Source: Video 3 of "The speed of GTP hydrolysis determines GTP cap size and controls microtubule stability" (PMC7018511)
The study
The authors make recombinant human tubulin in insect cells, either wildtype or with the catalytic glutamate 254 of α-tubulin changed, to alter GTP hydrolysis. They study the purified proteins in vitro and ask how hydrolysis relates to microtubule behaviour and to binding of the end-binding protein EB3.

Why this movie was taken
It is a nucleation assay with the E254A mutant (glutamate to alanine, intended to block hydrolysis) at 4 µM, with GTP, at 30°C. No cells and no pre-made microtubule seeds are present. The glass carries an immobilised rigor kinesin, which holds microtubules at the surface. Nothing is fluorescent: interferometric scattering (iSCAT) microscopy images unlabelled protein in one greyscale panel. Images are background-divided and filtered to reduce interference patterns and noise. A companion movie shows wildtype tubulin at 5 µM. The printed clock (min:s) starts at 01:00; the last one is hard to read, apparently a little over 9 min. Acquisition was at 1 Hz, so the 97 frames are probably a subset. Scale bar 5 µm.

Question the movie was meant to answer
Does this tubulin form microtubules without seeds at this concentration, and if so, how do their number and length change over time?

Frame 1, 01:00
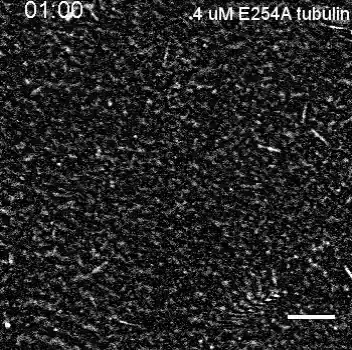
Purified αβ-tubulin dimers are assembling into microtubules here without seeds, cells or cofactors beyond GTP. Starting a microtubule is the hard step: small oligomers tend to fall apart until enough dimers hold each other end to end and side by side, and then elongation is favoured. In a normal lattice, glutamate 254 of an incoming α-tubulin completes the catalytic site around the GTP on the β-tubulin it lands on. Hydrolysis then weakens the lattice and permits catastrophe, the switch to rapid shrinkage. E254A is intended to remove that step, so the experiment asks whether a lattice presumably kept in a GTP state starts readily at only 4 µM, and whether its microtubules ever shrink.

Nucleation has already begun by 01:00. Roughly ten short, straight filaments, mostly about 2 µm long and in varied orientations, stand out by the light their protein mass scatters, probably held down by the rigor kinesin. If the clock starts at assembly, they grew at around 2 µm/min or faster. They could have nucleated on the glass or in solution before being captured; this frame cannot distinguish these. The surrounding speckle is too close to noise to be called oligomers or nuclei.

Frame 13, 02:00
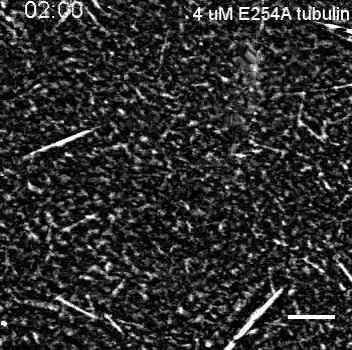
Assembly is now proceeding both in solution and at the surface. Two strongly scattering filaments, about 8 µm long or more, appear at nearly full length, one between 01:04 and 01:08, the other between 01:08 and 01:15. Tip growth would have to exceed 60 µm/min to make them, so they must have formed in solution and been captured, probably by the rigor kinesin. Shorter filaments land whole too: about 4 µm by 01:26 and just over 5 µm by 02:00. The longest scatter roughly twice as much per length as the early filaments, which suggests bundles, though a height difference could contribute.

Interference fringes precede one landing, suggesting a filament held by one end and tilted off the glass. New fringes right of centre at 01:31–01:42, then a hazy band several microns long, suggest another long polymer still hovering there.

Some early microtubules meanwhile lengthen gradually; one goes from 2.4 to 4.3 µm in the minute, gaining about 1 µm at each end, presumably by adding GTP-tubulin. I see no clear end-on shortening, but a minute is too brief to exclude catastrophe. One faint early filament is lost from view; detachment and disassembly both remain possible.

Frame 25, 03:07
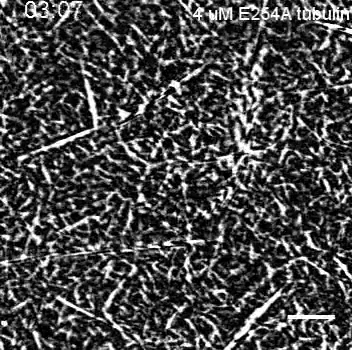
Assembly is accelerating, and both routes seen earlier contribute. A filament of about 5 µm, with a fainter extension, appears between 02:00 and 02:04, its end meeting an early bundle-like filament, too fast for tip growth. Several much longer polymers are settling at the same time. A broken line beside that junction is about 7 µm at 02:04 and about 12 µm and nearly continuous by 02:49. The hazy band right of centre sharpens into a track of about 13 µm. A roughly 20 µm structure resolves between 02:33 and 02:56 where fringes had built up. Their alternating light and dark stretches suggest they are still partly off the glass, so solution-formed polymer is probably being pinned gradually.

Filaments that landed earlier grow slowly, gaining about 0.5–1 µm over the interval where their ends can be followed. Meanwhile short, crossing segments multiply and the field's typical scattering signal rises by about 60%. Wildtype tubulin in the companion movie produces no such rise, so most of it is probably assembled or surface-bound E254A tubulin, though individual segments can't be counted. I see no clear shrinkage, consistent with a stable GTP-like lattice, although crowding now hides many ends.

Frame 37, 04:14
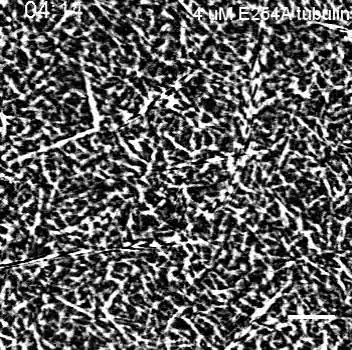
Polymer keeps accumulating: the field's typical scattering signal rises by a further 45% or so, and the surface is now so crowded that individual microtubules are hard to follow. One filament near the centre can still be traced: it is roughly 3 µm at 03:29 and a little over 4 µm by 03:52, its line extended at one end while the other stays put. Growth at that end would explain this, but progressive settling or a second short filament falling in line could too, so I wouldn't take a rate from it.

The roughly 20 µm structure shifts sideways along one half and adopts a smooth curve between 03:29 and 03:52. That supports incomplete attachment: kinesin probably pins some stretches while others remain free to bend.

The bundle-like filaments largely keep their ends. Their weaker contrast probably reflects rising background and filtering rather than lost tubulin. However, one filament of 4–5 µm fades from view by about 03:18 without visible shortening, so detachment, masking or rapid disassembly all remain possible. Overall, assembly clearly outpaces loss.

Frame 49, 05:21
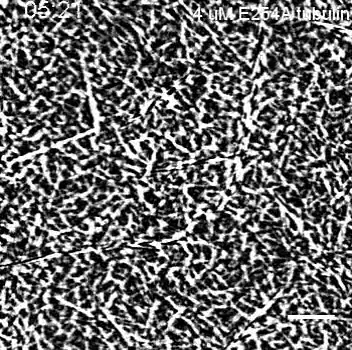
Polymer is still accumulating near the glass, although the crowd no longer lets me name new filaments: the field's typical scattering signal rises by about another quarter, a little more slowly than in the minute before. Long microtubules already there are also being drawn down or rearranged. In the crowded region right of centre, the broken, fringed track more than 10 µm long gradually becomes more continuous by about 04:48. Nearby, a straight filament of roughly 9 µm becomes clearer, still with alternating light and dark contrast. Both probably formed in solution and are now being pinned stretch by stretch by the rigor kinesin, though tip growth or later arrivals could also contribute.

The roughly 20 µm structure changes shape again, losing its smooth curve and straightening, so parts of it remain free to move.

The two meeting bundle-like filaments hold their positions and nearly the same lengths. A few short segments weaken or vanish against the dense background, without visible end-on shortening. Most of what scattered most strongly at the start of the interval is still strong at its end, so gain outweighs loss, as expected if hydrolysis is blocked.

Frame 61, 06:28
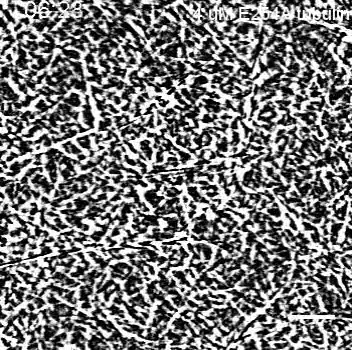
Tubulin is still accumulating near the glass while the long microtubules are rearranged. The field's typical scattering signal rises by about a quarter, but part of that comes as a step around 05:30, which could be a small focus change, so the underlying gain is probably slower than before. The straight filament near the centre, about 9 µm long at 05:21, blurs into two nearly parallel tracks around 05:55, then sharpens into a line traceable for perhaps 13 µm. A second microtubule settling alongside, or the first shifting while partly unattached, explains that better than tip growth alone. A thin, straight segment of about 4 µm also becomes clearer beside the junction of the bundle-like filaments by 05:43 and persists; it lies along the 12 µm line that settled there earlier, so it is probably part of that polymer coming down again rather than a new one.

The roughly 20 µm structure keeps its far part in place, but its inner end no longer follows the same bent path by 06:28, suggesting a still-mobile end rather than shrinkage.

The bundle-like filaments hold their positions while their contrast falls further. No filament clearly shortens from an end. That remains consistent with a lattice that rarely or never undergoes catastrophe, but dense polymer and background could hide short-lived losses.

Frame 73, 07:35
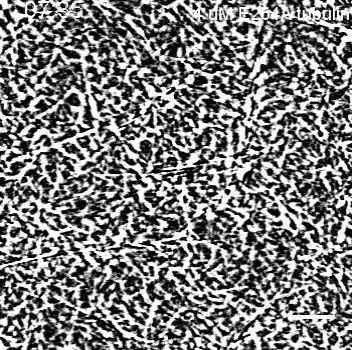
Accumulation of tubulin near the glass is slowing: the field's typical scattering signal gains only about 10% over this interval, roughly half the previous rise. Free tubulin running down would do this, but a nearly covered surface, where new polymer adds little contrast, would look the same. Long microtubules remain near the glass, their contrast sinking into the dense background.

The roughly 20 µm structure is the most informative. Its middle becomes broken and faint while its far stretch stays sharp and its inner stretch can still be traced. A catastrophe would remove tubulin progressively from an end, so a fading middle points instead to masking by other polymer or to an unpinned stretch changing height, which alters interference. The central line likewise keeps a doubled stretch of roughly 8 µm while its farther part breaks up, so the apparent 13 µm length at 06:28 may have come partly from overlapping polymer.

One bundle-like filament loses its outer portion to the background without a clearly retreating end, so some disassembly can't be excluded. Overall, the persistence fits a lattice stabilised by blocked hydrolysis.

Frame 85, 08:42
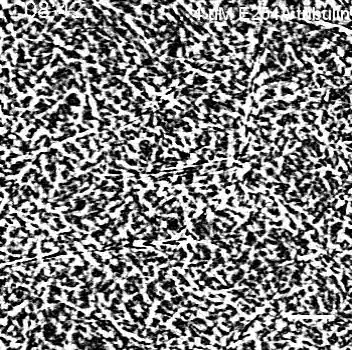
Net accumulation is nearly over as far as the surface shows: the field's typical scattering signal rises only about 8%, and what stands out is the endurance of long polymer. The broken, fringed track right of centre becomes a thinner, straighter and more continuous line over several microns by about 08:09, then holds that course. This is probably a microtubule settling flatter or shifting sideways as kinesin binds more of it; a change in overlapping polymer could look similar.

The roughly 20 µm structure keeps its sharp far stretch and traceable inner stretch, with broken pieces between them still in line. Its middle therefore probably never disassembled, supporting the earlier reading of masking or height change. The doubled central stretch also persists. The bundle-like filament beside the scale bar, in place since 01:15, keeps its inner stretch but loses contrast along its outer part, where another filament meets it at an angle and makes the pair look gently curved. No end can be followed retreating, so masking, lifting or partial loss all remain possible.

No catastrophe is identifiable. That agrees with blocked hydrolysis, but a surface this dense could conceal shrinkage of individual microtubules.

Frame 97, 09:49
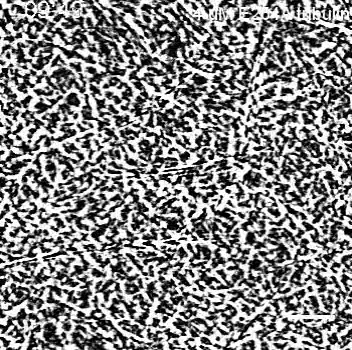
The system changes little in this last minute, and the microtubules that can still be read simply persist. The far stretch of the roughly 20 µm structure, about 6 µm of it within view, keeps its course and sharpness, and the doubled central stretch and the straightened track right of centre also stay in place. The field's typical scattering signal rises only about 6%, and its pattern stays nearly the same. A thin straight filament left of centre becomes more broken, but without a retreating end, so masking or a height change is as likely as loss.

This persistence can't be credited to the mutation alone. In other work, rigor kinesin held even GDP microtubules nearly stable, their plus ends losing only about 0.16 µm/min [PMC3921467], so a clamped stretch might survive a catastrophe. Elsewhere, E254A microtubules do show no catastrophes [PMC11893814].

Overall, E254A tubulin at 4 µM clearly starts microtubules without seeds, and their number and length rise early; accumulation then slows, through falling free tubulin or a surface already full. The companion movie of wildtype tubulin at the higher 5 µM shows no filaments and no rise in signal, which ties the nucleation here to E254A.

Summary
Purified E254A αβ-tubulin assembles here without seeds. Dimers must first form a nucleus, which then elongates as GTP-tubulin adds to its ends. The mutation is intended to block the hydrolysis that normally weakens the lattice and allows catastrophe. By 01:00 about ten microtubules, mostly near 2 µm, were on the glass. Two filaments of 8 µm or more appeared within single steps of 4–7 s by 01:15, too fast for tip growth, so they must have formed in solution before capture, probably by the rigor kinesin. Up to about 03:07 microtubules kept landing, including polymers of about 12, 13 and 20 µm that settled gradually, while held ones lengthened at roughly 0.5–2 µm/min. From about 04:14 the surface was too crowded to follow most individuals, but the field's scattering signal kept rising, and more slowly after about 06:28. Long polymer was still rearranging, and several long stretches persisted to 09:49. No end-on shrinkage was identified. Several filaments faded, through masking, lifting or undetected loss.

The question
Yes for nucleation: E254A tubulin forms microtubules without seeds at 4 µM. They are present at 01:00, and number and length both rise early. At 03:07 the field holds many more filaments, several of 5–20 µm, although landing from solution contributes, so visible number isn't a nucleation rate. The companion movie of wildtype tubulin at 5 µM shows no filaments and a flat signal from 01:00 to 08:54, so E254A starts far more readily even at a lower concentration; later work likewise describes its nucleation as extremely efficient [PMC11893814]. After about 04:14 individuals can't be counted or measured. The typical scattering signal rises by about 60% between 02:00 and 03:07 but by only about 6–10% per interval from 06:28 on. It is not a measure of mass, so this slowing could mean falling free tubulin or a filled surface. Stability fits blocked hydrolysis without proving it, because rigor kinesin stabilises even GDP microtubules [PMC3921467].

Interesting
1. Solution-formed polymer seems to outgrow surface polymer. Reaching 8 µm by 01:15, or 20 µm by 02:56, needs over 6 µm/min if assembly began at clock zero, against roughly 0.5–2 µm/min at the surface. Stable microtubules might anneal end to end, or kinesin might slow growth; an earlier start or bundling could also explain it. Confidence is low. Mixing two separately labelled populations would test annealing; varying kinesin density would test the surface.

2. Some filaments scatter roughly twice as much per length as the early ones from first appearance. They are probably bundles (moderate confidence), perhaps formed by microtubules associating in solution. Comparing contrast with single microtubules at low density, plus electron microscopy, would tell.

3. Long polymer settles stretch by stretch, with alternating contrast and shifting curves. Partial pinning is likely (fairly confident); whether the tension or bending affects the lattice is a guess. Height-resolved imaging at several kinesin densities, with EB3 as a lattice-state reporter, could test both.

